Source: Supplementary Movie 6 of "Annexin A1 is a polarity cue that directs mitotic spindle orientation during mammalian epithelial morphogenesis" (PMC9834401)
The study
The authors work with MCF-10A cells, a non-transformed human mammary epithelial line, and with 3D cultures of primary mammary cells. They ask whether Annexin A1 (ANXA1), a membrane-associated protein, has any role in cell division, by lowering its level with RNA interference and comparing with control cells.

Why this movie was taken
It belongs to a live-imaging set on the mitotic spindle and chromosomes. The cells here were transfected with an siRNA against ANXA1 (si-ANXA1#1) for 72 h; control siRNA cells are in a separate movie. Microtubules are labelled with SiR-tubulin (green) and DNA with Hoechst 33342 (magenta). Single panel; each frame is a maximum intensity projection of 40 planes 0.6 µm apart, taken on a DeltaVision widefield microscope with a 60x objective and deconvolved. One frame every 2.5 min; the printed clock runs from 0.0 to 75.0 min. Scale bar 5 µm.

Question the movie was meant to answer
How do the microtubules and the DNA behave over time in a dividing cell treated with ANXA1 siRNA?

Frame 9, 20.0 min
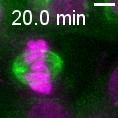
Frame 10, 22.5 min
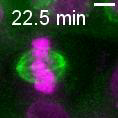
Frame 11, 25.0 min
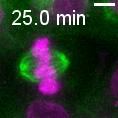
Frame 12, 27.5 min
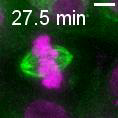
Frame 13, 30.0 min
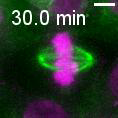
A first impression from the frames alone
The spindle overshoots and returns along its own axis, so the 30 min jump may be half of an oscillation. Seen: the midpoint between the poles creeps one way at 20-27.5 min, jumps 4-5 µm the same way at 30.0 min, then moves back by roughly 3-4 µm between 32.5 and 40.0 min, while the neighbouring nucleus hardly moves. The chromatin makes the same return. My earlier statement that the spindle did not spring back holds only until 32.5 min. Established: imbalanced cortical dynein pulling can make spindles oscillate along their axis in other human cells. Inference: the cortical force balance or its polar off-switch may be disturbed, and the return spans the probable anaphase onset. Spreading chromosomes could shift the apparent midpoint, but the poles moved too.

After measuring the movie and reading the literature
Dividing spindle swings sideways; normal cells swing too
In one Annexin A1-depleted cell the whole spindle really slides several micrometres one way, then the other, then back as the chromosomes separate, but both untreated cells we could measure also slide and reverse, though less, so the movement cannot be put down to losing Annexin A1.

First, what could not be tested: this movie has no cell outline, so motion of the spindle relative to the cortex is unproven here, and no force generator is imaged, so the cause is untested.

The movement itself is real, in one cell. Both poles and the chromosomes slide together along the spindle axis, 4-4.8 µm in one 2.5-min interval at 30 min, then about 3.5 µm back between 32.5 and 40 min, while the neighbouring nucleus stays within one pixel. Drift, splicing and chromatin spreading cannot produce that. The first reader missed an earlier part: from 12.5 to 20 min the spindle's centre moves 4 µm the opposite way. The track is left, right, then centre. With at most one and a half irregular swings, 'centring with overshoot' is as fair a name as 'oscillation'.

The inference that losing Annexin A1 disturbs the cortical force balance is not supported, because 2 of 2 control cells also slide and reverse. In control Movie 1, where GFP-LGN draws the cell edge, the plate moves 3.5 µm left, 4.7 µm right over two frames and 2.7 µm back relative to the cell midline, and is centred just before anaphase. In control Movie 5 the spindle shifts 2.7 µm left, 5.7 µm right and at most 1.7 µm back, with the cell's right edge roughly still and its left edge uncertain.

Some measurements go the other way. The depleted cell has the largest range (7.6 µm) and the largest step of the three, and 0 of 2 controls returns as far through anaphase onset. LGN at the two rims of Movie 1 did not clearly alternate with the plate, so the proposed mechanism gains nothing. Part of the motion could be the whole cell shifting. The three other depleted cells opened are end-on, collapsed or multipolar and could not be compared.

The source paper covers much of this: larger plate displacement after knockdown (2.64 against 1.74 µm), unchanged velocity, control plates oscillating about their starting place, and off-centred then centred control metaphases. Its oscillation index counts rotations and its plate tracking ends before anaphase, so only the axial description and the return through anaphase are left unreported. Back-and-forth spindle motion coupled to LGN is described elsewhere.

Best reading, about 70%: ordinary axial wandering and centring. About 12%: losing Annexin A1 makes the swings larger and later. Pole tracking against a labelled membrane in many planar bipolar cells, through anaphase, would decide.

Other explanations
(1) ANXA1 loss enlarges or prolongs the swing (about 13%). For: largest amplitude here (1 depleted cell against 2 controls); the paper's population displacement is larger on knockdown (2.64 against 1.74 µm); its text links longer, stabler astral microtubules to one-sided spindles. Against: 2 of 2 controls swing and reverse; plate velocity unchanged in the paper.
(2) Whole-cell shift or rounding between neighbours (about 15%, as main cause). For: trailing dark zone changes sides; no membrane marker; in si-ANXA1 Movie 2 the entire cell moves and rounds. Against: neighbour nuclei static; in control Movie 1 most of the motion is within the cell.
(3) Projection, z tilt, or spreading chromatin shifting the midpoint (about 2%). Against: both poles and chromatin move together by 4-5 µm at 30 min while pole-to-pole length changes only 12.1 to 13.1 µm.
(4) Stage drift or spliced frame: excluded by static neighbours.

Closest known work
PMC9834401 (source, opened): nearest. Same cells, larger plate displacement on knockdown; does not separate axial motion and stops before anaphase.
PMC7521479 (opened, passages only): monopolar spindles oscillate end to end in cells on narrow lines, and a model of coupled spindle and LGN dynamics gives bipolar spindle movement in flat cells; different system, no ANXA1.
PMC6240335 (opened, passages only): Plk1 limits cortical NuMA/dynein; cites pole-based Plk1 as distance-dependent off-switch; does not report this swing.
Left as new: only the axial description and its return across anaphase onset in one depleted cell.
Recalled, not found in the search and not opened: Kiyomitsu and Cheeseman 2012 and 2013; Rankin and Wordeman 2010. Leads only.

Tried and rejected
Stage drift and splicing (neighbour template match, frame differences: rejected). Cell outline in Movie 6 from low-level green and red signal: no usable edge, only a trailing dim zone. The top green template track drifted and was not used. Movie 5 neighbour template is unreliable early (search limit) and late; cytoplasmic Hoechst edge used instead, its left edge uncertain. Movie 7: plate drifts many micrometres over tens of minutes with a collapsed spindle and a moving neighbour; Movie 8 multipolar. LGN left/right alternation in Movie 1: not seen clearly. Movie 1's printed clock gives 2.5 min per frame but the legend says 3 min, so its speeds are uncertain and only distances are compared.

